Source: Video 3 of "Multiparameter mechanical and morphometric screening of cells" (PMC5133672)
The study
The authors push suspended single cells through a microfluidic channel into a junction where opposing flow stretches them, film them with a high-speed camera, and extract 15 measures of size, deformation, timing and shape from each cell. They test whether these measures can tell cell types and states apart.

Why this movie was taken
It appears to illustrate the automated image analysis. There is no label or stain. The layout is six pairs of panels (two columns, three rows). In each pair, the left panel is a grey-scale crop of the camera image; the right panel appears to be the same crop unwrapped around its centre (angle across, distance from the centre upwards), with a thin white line that is probably the computed cell-border trace. Flat grey areas are probably padding. Some morphology measures come from such a trace, for example how often it crosses its moving average. The cell type, treatment, frame interval and scale are not given, and it is unclear whether consecutive frames show the same cells.

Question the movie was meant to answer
What do the cell outline and its unwrapped trace look like, and how do they vary between cells and frames?

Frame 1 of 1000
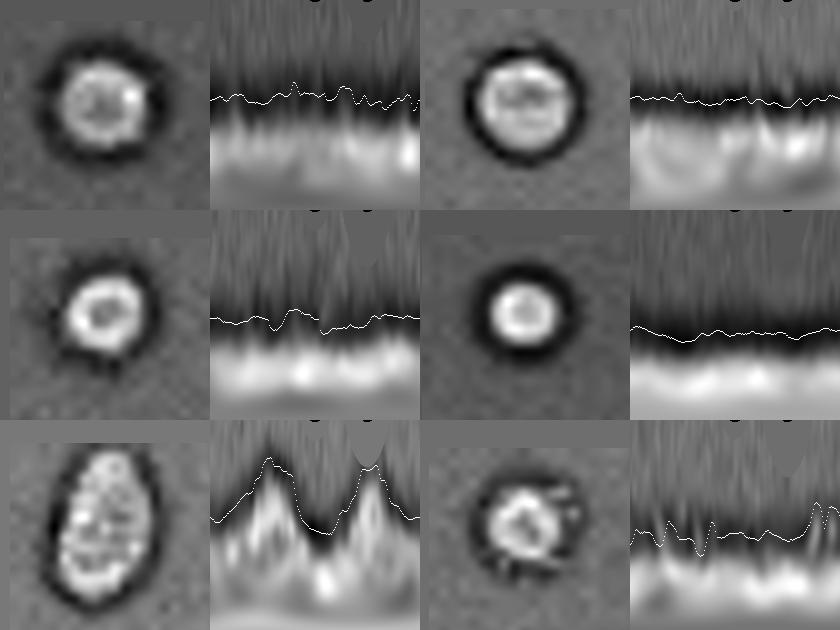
These are single suspended cells, each a membrane-bound body whose shape is held by a thin actomyosin cortex beneath the membrane, with the cytoplasm and nucleus resisting deformation inside. In suspended cells generally, cortical tension pulls the surface toward a sphere, and opposing flows stretch the cell to a degree set by cortex, nucleus and viscosity. The experiment asks whether that response, together with size and surface shape, reports cell type or state. Without a label, contrast comes from refraction, so the dark rim marks the cell edge only approximately.

Four of the six cells are nearly round, as expected when cortical tension dominates, and their unwrapped borders stay almost level. They differ in size and internal texture; the small cell in the middle row has the smoothest interior, but the larger, smooth-rimmed cell at upper right has the most level border, its radius varying by only about 3% around the cell. The lower left cell is elongated and granular, and its border rises twice per turn, once for each pole. Flow may be stretching it, but a single frame cannot exclude an intrinsically irregular cell or a doublet. The lower right cell carries small bodies around its edge that throw the trace into sharp spikes; these are possibly blebs, where membrane detaches from cortex, though fragments or attached debris would look similar. Viability and cell type cannot be read here.

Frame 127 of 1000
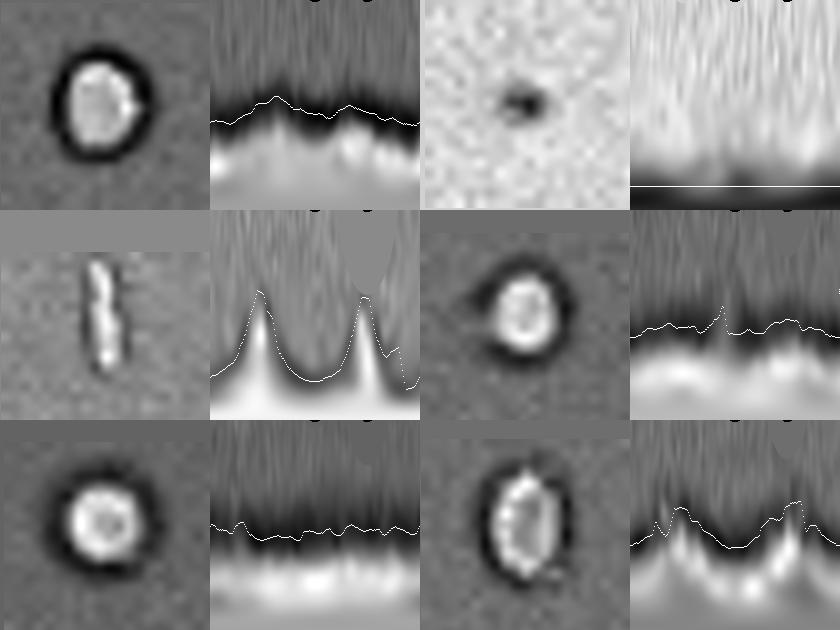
Flow carries one cell after another into the junction and draws nearly all of them from round to elongated. Each panel follows a single cell through its passage, then switches to another: about two dozen passages end in this interval, typically with the cell nearly round at first and stretched in its last few frames. The stretched cells share one axis, their borders peaking at the same two angles. A common starting shape and axis within each passage favours extensional flow over random irregularity. The elongated lower left cell from the opening is the exception: it is already long whenever seen, so its loading cannot be followed. Two passages are shown twice, which means the panels replay stored passages and share no common clock.

The round lower left cell is probably still upstream, because earlier cells looked the same before yielding; roundness here does not show stiffness. The middle left rod enters bent and thin, then straightens and turns along the stretch axis, so it is a flexible fragment or fibre rather than a stretched cell. The dark speck at upper right has no cell body, and its flat trace should not be read as a smooth cell. Small surface bodies vary between cells.

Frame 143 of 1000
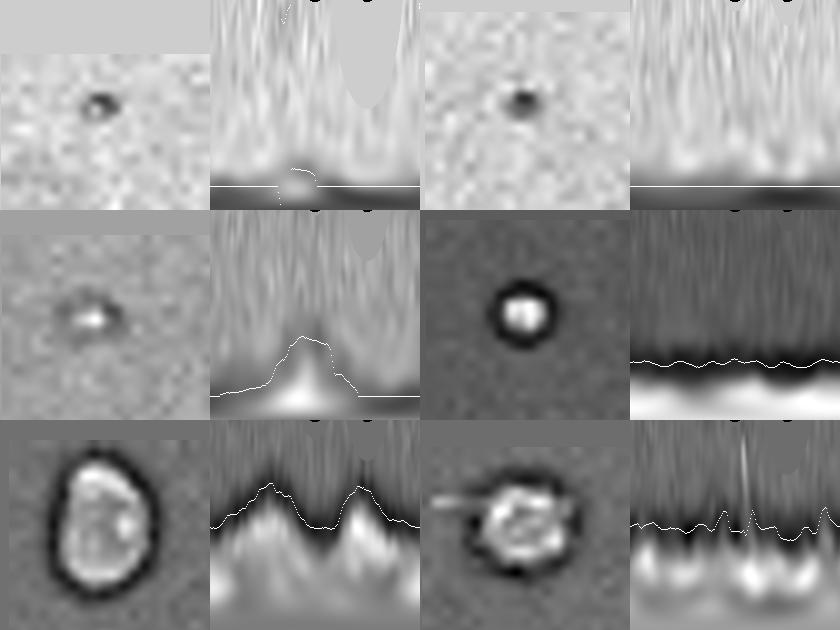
Flow loads the middle right cell through one continuous passage. It is round at first, briefly carries a small bud on one flank, then becomes oval and narrow, its length along the stretch axis rising from about equal to its width to nearly 1.7 times it. While still in view it broadens again to about 1.4 times, so part of the strain relaxes during loading, before the cell leaves. The small, smooth cell with a level border belongs to the next passage. The previously round lower left cell also yields, to about 1.5, which confirms that it had been upstream rather than stiff.

The large granular cell now at lower left is egg-shaped from its first frame and keeps the same proportions so far. Its unequal border peaks may therefore reflect an intrinsically uneven cell or an off-centre nucleus, since loading has not been seen. The lower right cell is rounder and rough-surfaced, and carries a thin filament at right angles to the stretch axis. This is possibly a membrane tether or an attached fibre; the border trace omits it while registering smaller surface bumps. The specks and faint rings are probably debris, and their partial traces say nothing about mechanics.

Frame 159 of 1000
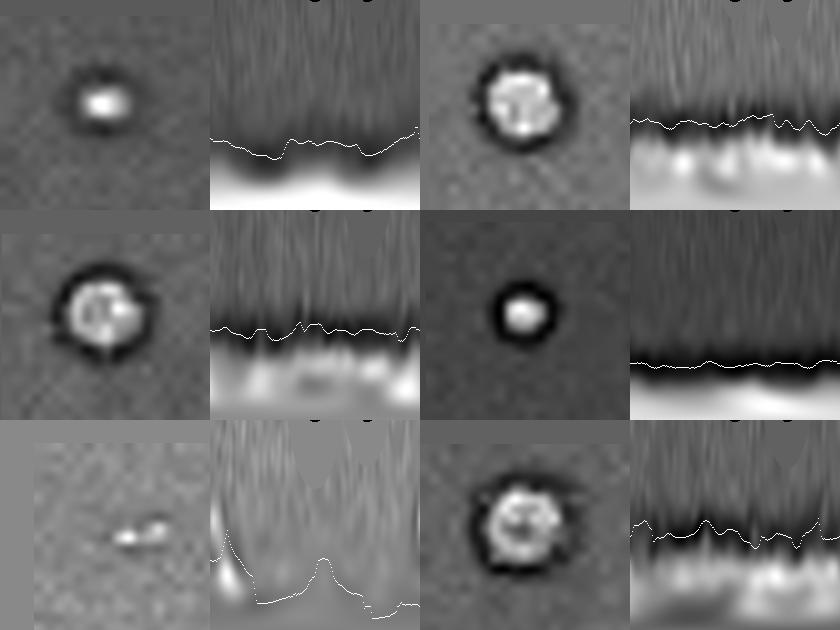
Opposing streams compress the large lower left cell on alternate flanks as it is drawn out. One flank dents and flattens while the cell lengthens to about 1.7 times its width; it then broadens to a D shape, narrows sharply to 2.4 times, and reappears as a longer crescent flattened on the opposite flank before debris takes its place. Texture and size carry through, so this is one cell. It probably overshot the junction's centre and was pushed back by the opposite stream: in companion recordings of the whole junction from this study, single cells flatten on one side and then the other before leaving. In this inertial regime, flank compression is estimated to far exceed viscous pulling (PMC6428867), which fits dents forming at the flanks. The swap of sides favours flow over an off-centre nucleus as the cause.

The small smooth cell at middle right only becomes mildly oval, across the stretch axis, then round again, so it shows no clear stretching. Granular round cells replace debris at middle left and upper right, while a blurred small cell appears at upper left. The lower right filament shortens to a stub while its cell is still in view, by retraction, folding or rotation, before another cell replaces that one.

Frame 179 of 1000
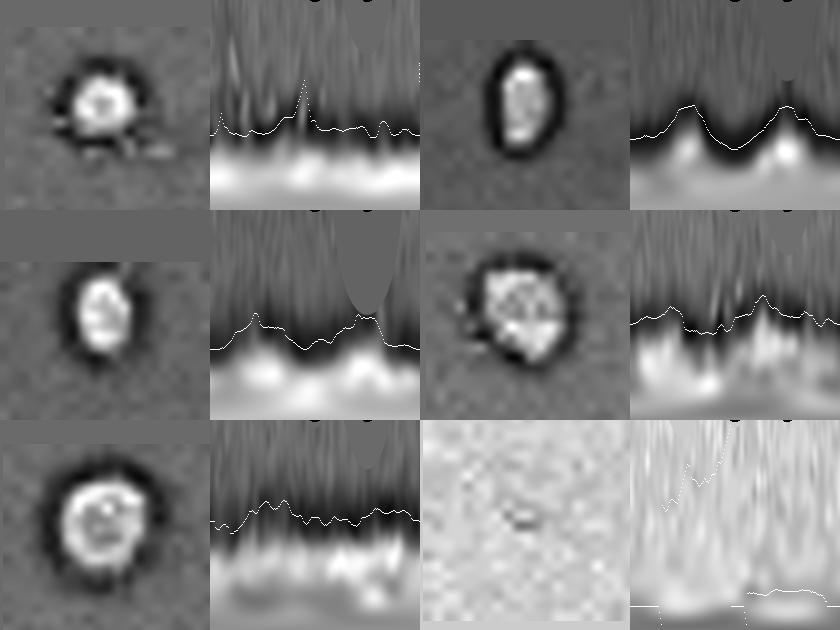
Several cells keep their round shape for a while and then yield within a few frames, as a cell carried into the extensional zone should. At lower right, a rough, granular body stays nearly round, then suddenly becomes about 1.45 times as long as wide, broadens to 1.2 with one bulging flank, and narrows again to 1.5 before debris takes its place. As it is a single passage, cortex, cytoplasm and nucleus are deforming together and partly recovering between two compressions. The padding beyond its pole deepens, so it is also moving out along the stretch axis, as the outflow would carry it.

The middle left cell does the same, lengthening to 1.4, shortening to about 1.25 and lengthening again. The shortening is therefore probably not final recoil on leaving; a cell swinging across the junction's centre between the two streams would be squeezed, released and squeezed again. The upper right cell goes from round to elongated last. The small smooth cell stays nearly round until a larger one replaces it; low load and high stiffness remain indistinguishable. The new upper left and middle right cells carry surface bodies, either blebs or fragments, so their rough traces may not reflect cortex.

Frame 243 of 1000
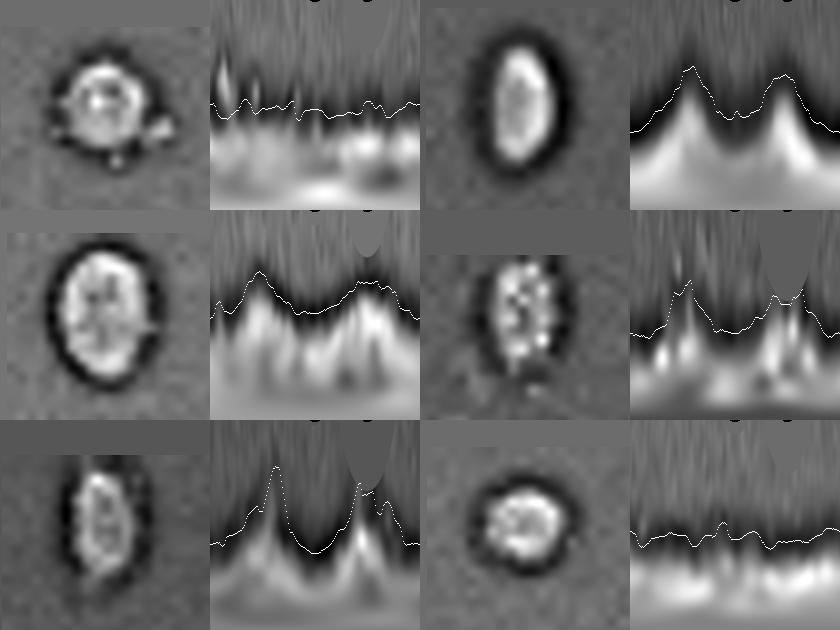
Flow squeezes cells repeatedly as they cross the junction, and cells with very different surfaces take part. The upper right cell, long round with an almost level border, becomes egg-shaped, then flat on one flank, then flat on the other, and finally a slim body about 1.55 times as long as wide; its border peaks rise unevenly on the way. The small upper left cell alternates between a spindle of about 1.5 and a fuller oval of about 1.2 to 1.4. Both are single passages, so cortex and interior partly recover between compressions instead of yielding steadily. The upper right cell shows little padding beyond its pole although it is stretched, so elongation begins before the outflow carries a cell far.

At middle right, a round cell ringed by small bodies becomes narrow within its own passage, with fairly clear flanks and bodies left mainly near the poles. Flow is probably sweeping loosely held blebs or fragments along the surface. At lower right, a large cell is elongated from its first frame, with a small body at one pole adding a sharp spike to a broad border peak and mixing local roughness with whole-cell shape. A smaller, rounder cell then replaces it.

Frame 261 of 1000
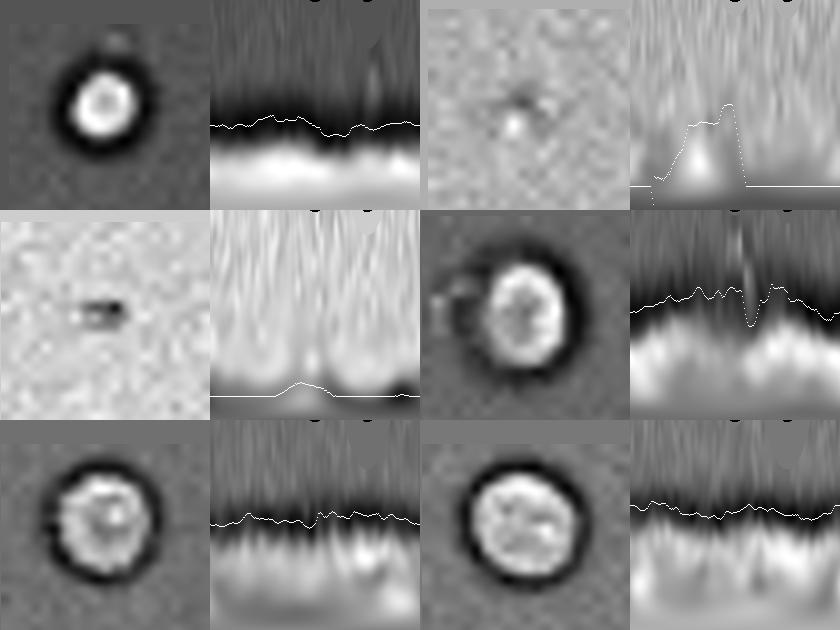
Cells are squeezed, partly released and squeezed again while still in the junction. At upper left, a round cell ringed by bodies narrows to about 1.8 times as long as wide, broadens to 1.1 in the next frames, then narrows again to nearly 1.7 before its passage ends. This is one cell, so its cortex and interior recover most of their shape within a few frames and then yield a second time; swinging between the opposing streams explains that better than relaxation in the outflow. Small bodies stay beside it throughout, so some are probably attached blebs or fragments. At lower left, a narrow cell broadens with deep padding beyond its pole and leaves; the round cell that follows is another one, so full recovery is not seen.

The round cells in the lower row barely change, probably because they have not yet met strong flow, and a much larger one has just arrived at lower right. At middle right, a round cell becomes oval in one passage; the sharp notch in its border lies beside bodies on one flank, so it probably reflects disrupted tracing rather than a cortical dent. The stretched upper right and middle left cells give way to debris.

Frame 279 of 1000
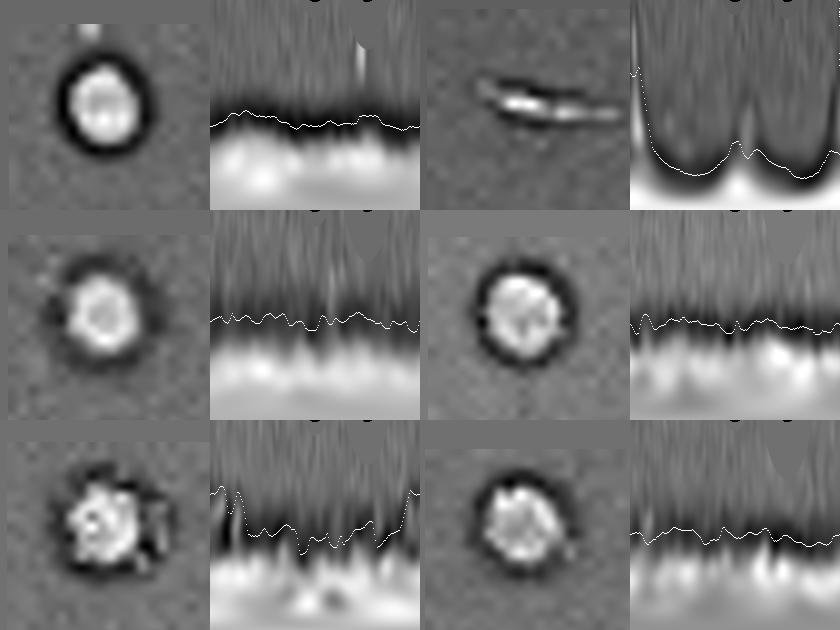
The large lower right cell now yields, supporting the earlier reading that it had not yet met strong flow. It stays round for most of the interval, then within a few frames becomes egg-shaped and finally a long crescent with one flattened flank, its two border peaks rising. If this is one cell, uneven pressure from the opposing streams is probably bending it as extension draws it out, as suggested for the earlier crescent. A small round cell then replaces it. The middle right cell also lengthens, and lower left shows an elongated cell, before rounder cells replace both.

The new lower left cell remains round while bodies gather more on one flank, lifting its border there; loose blebs or fragments may be shifting, or the cell turning. The next middle right cell starts mildly oval across the stretch axis, then looks rounder, possibly recovering from compression or shear, unless replaced. The thin rod at upper right also lies across that axis, so it is more likely a flow-aligned fibre or fragment than an extensionally stretched cell.

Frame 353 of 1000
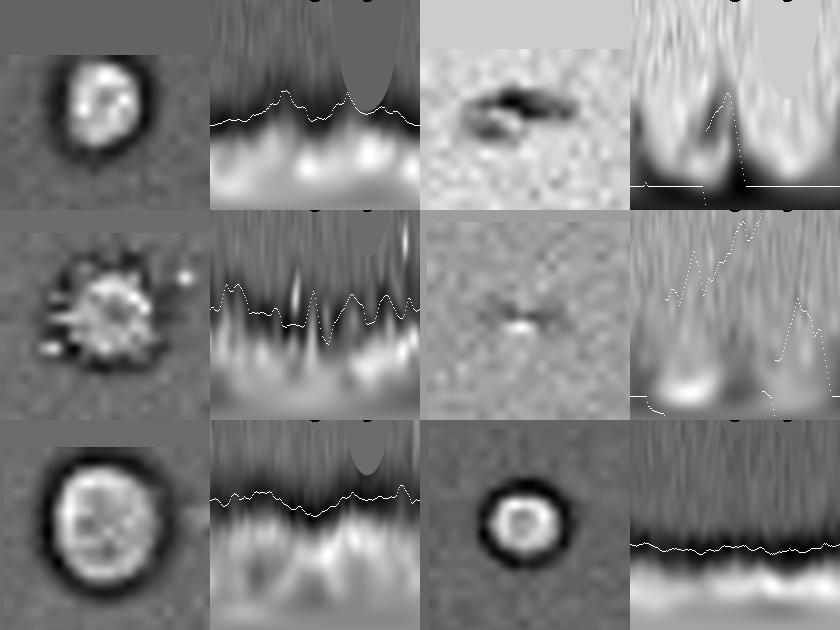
Flow stretches cells along the shared axis, including cells that first lay across it. The clearest is a smooth cell at lower left: it begins as a flattened oval about a quarter wider across the axis than along it, slowly becomes round, tilts, and then lengthens to 1.75 times its width with one tapered pole, all in one passage. Shear or compression in the inlet could give the crosswise shape, which is lost before the junction draws the cell the other way. The next lower left cell repeats the order more weakly, from tilted oval to round to slightly elongated. Before them, the round cell carrying surface bodies became elongated with bodies still at its flanks and poles, so those are probably attached blebs or fragments riding on a deforming cortex.

At lower right, one cell has a pointed corner from the start; the corner changes position around the outline and finishes as the tapered pole of a teardrop. The taper therefore began as an existing irregularity, perhaps a local protrusion, which flow then drew out. The upper right rod turns from the inlet direction through the stretch axis, as a stiff fragment or fibre would. The right-hand panels above now hold debris, whose broken traces measure no cell.

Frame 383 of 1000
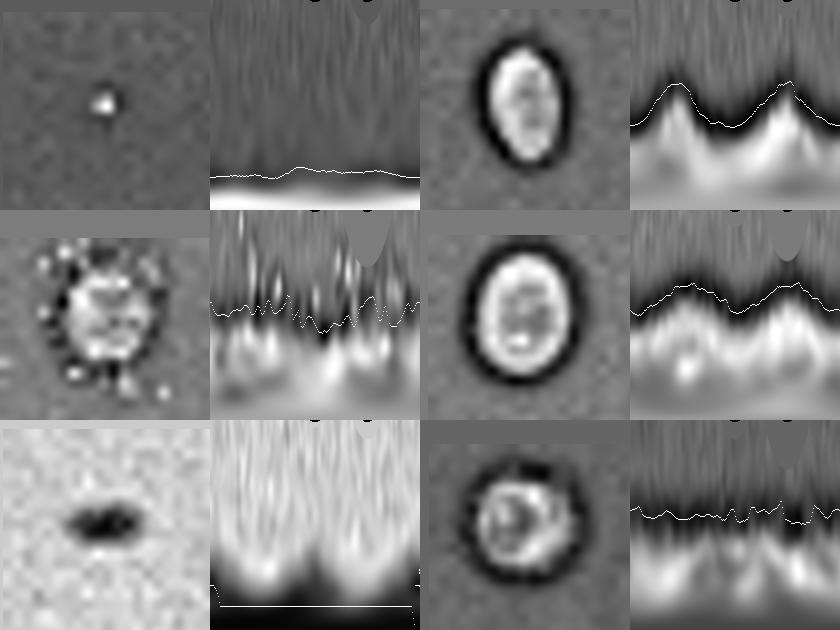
Flow is stretching the two upper right-hand cells, which replaced debris. The middle one is round at first, then lengthens quickly into a narrow granular body with two steep border peaks. If this is one cell, its flanks roughen as it elongates; stress may be raising internal pressure and detaching membrane from cortex, or simply bringing existing bodies into view. The shorter, smooth-edged oval that follows is more likely a new cell than recoil, because both roughness and texture change.

At upper right, a round cell becomes slightly oval at an angle to the stretch axis, then elongates along it. The small lower right body similarly goes from crosswise oval to round to egg-shaped, before a larger, granular round cell appears. These sequences, if continuous, favour inlet shear drawing cells along their approach before the junction turns the load.

The large lower left cell lengthens only slightly before debris replaces it. Cells ringed by bodies recur at middle left, mostly round, so their spiky traces report surface disruption rather than strain.

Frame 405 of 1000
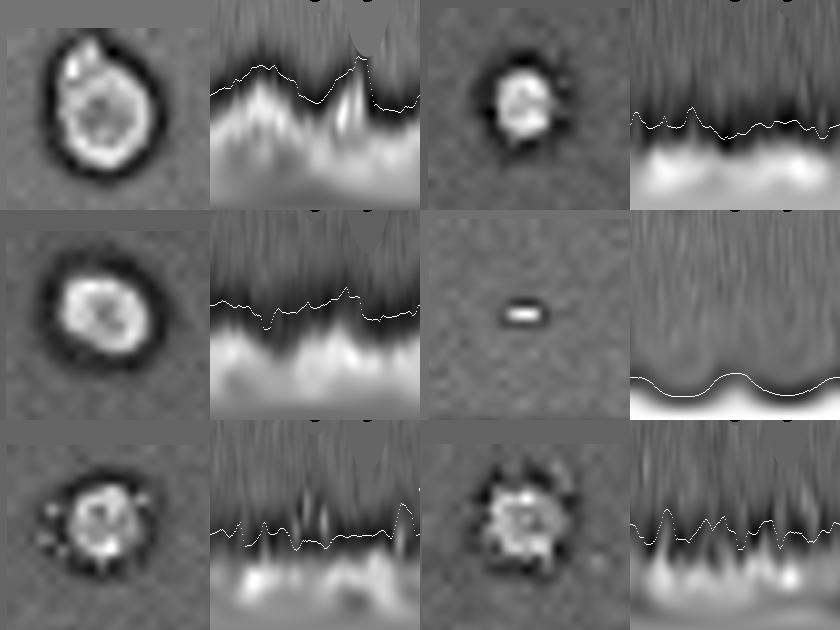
Flow draws out three cells, at different rates. The middle right cell stays a stable oval, then within a few frames becomes a long, narrow body with an even interior and two sharp border peaks before debris replaces it. This fits my reading that the oval was a new arrival: its cortex and interior probably held under modest stress, then yielded at the junction. The large lower right cell changes similarly, from round to elongated.

The ringed middle left cell, if the same one, becomes narrow, its flanks clear and its bodies confined to the poles, one as a trailing strand. Flow may be sweeping loosely attached blebs or fragments poleward, so a ringed cell's trace can report strain once it is loaded. Its smooth replacement goes slowly from round to a tilted oval, consistent with inlet shear.

The new upper left cell has a granular lobe at one pole, sharing its rim: a bleb, an adherent fragment or a small second cell. The lobe raises one border peak, mimicking asymmetric stretch.

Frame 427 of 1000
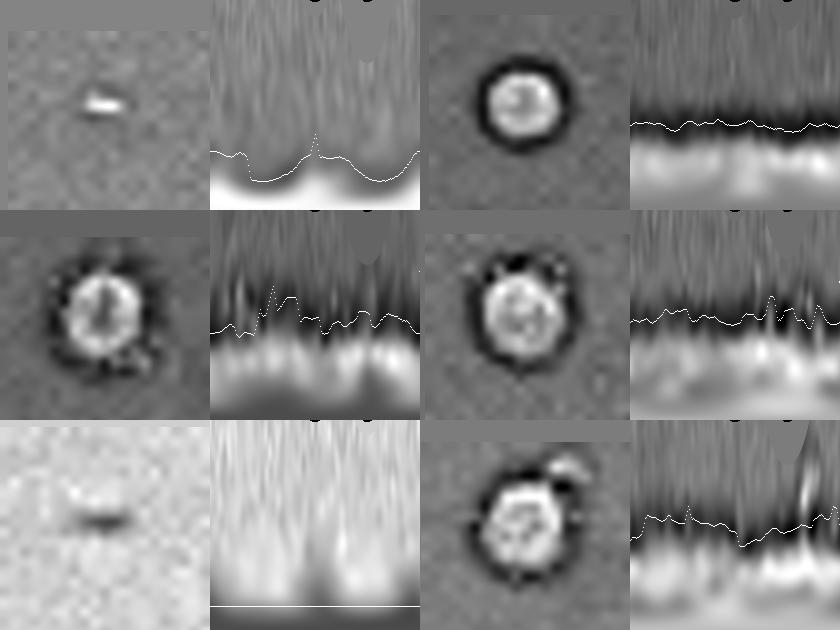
Flow carries a new group of cells through loading. The lobed upper left cell stays broad, then abruptly becomes a D shape with one flattened flank, and at once a narrow body more than twice as long as wide with two nearly equal, sharp border peaks, before debris replaces it. This is one passage; its lobe ends up drawn into the pole, favouring a firmly joined bleb or second cell over loose debris. The flattened stage suggests that one stream pressed the flank before both compressed the cell.

The tilted middle left oval flattens on one flank, then aligns and lengthens with the stretch axis before a ringed cell appears. This order fits inlet shear followed by uneven opposing flow, with the cortex and interior yielding last. The ringed lower left cell elongates only moderately and keeps bodies at its edge, so surface disruption need not mean a soft cell; its load is unknown.

The new round upper right cell barely changes, probably still upstream. Bodies become visible near one pole of the middle right cell during its own passage, through blebbing, rotation or a change of focus. At lower right, a body stays beside a round cell, suggesting attachment, yet the border trace largely omits it.

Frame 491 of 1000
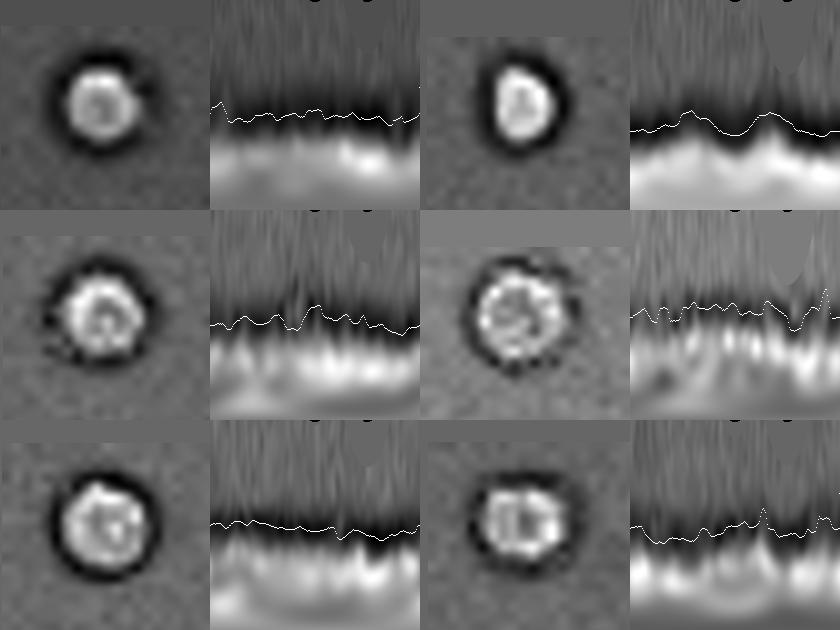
Flow draws out several cells, and by the end rounder ones have replaced most of them. At middle left, a granular round cell elongates moderately and leaves. A larger, smooth cell follows that is egg-shaped from its first frame; its pointed end swings to one side as the cell tilts, and it is then squeezed to a slim body over twice as long as wide, broadens to a tilted teardrop of about 1.6, and slims again. The tapered pole is thus part of the cell as it arrives, and the junction exaggerates it; a small ringed cell comes next.

The lower right cell tilts and then elongates along the stretch axis, while the small body beside it ends up clear of its surface, so that body was only loosely held. Next comes a smooth round cell beside a neighbour; its level border trace excludes the neighbour, although so close a cell could alter the local flow. The last lower right cell is slightly flattened across the stretch axis.

The small upper right cell goes from round to slightly oval to flat on one flank, probably under early, uneven pressure. The remaining round cells show little strain, so their stiffness cannot be judged.

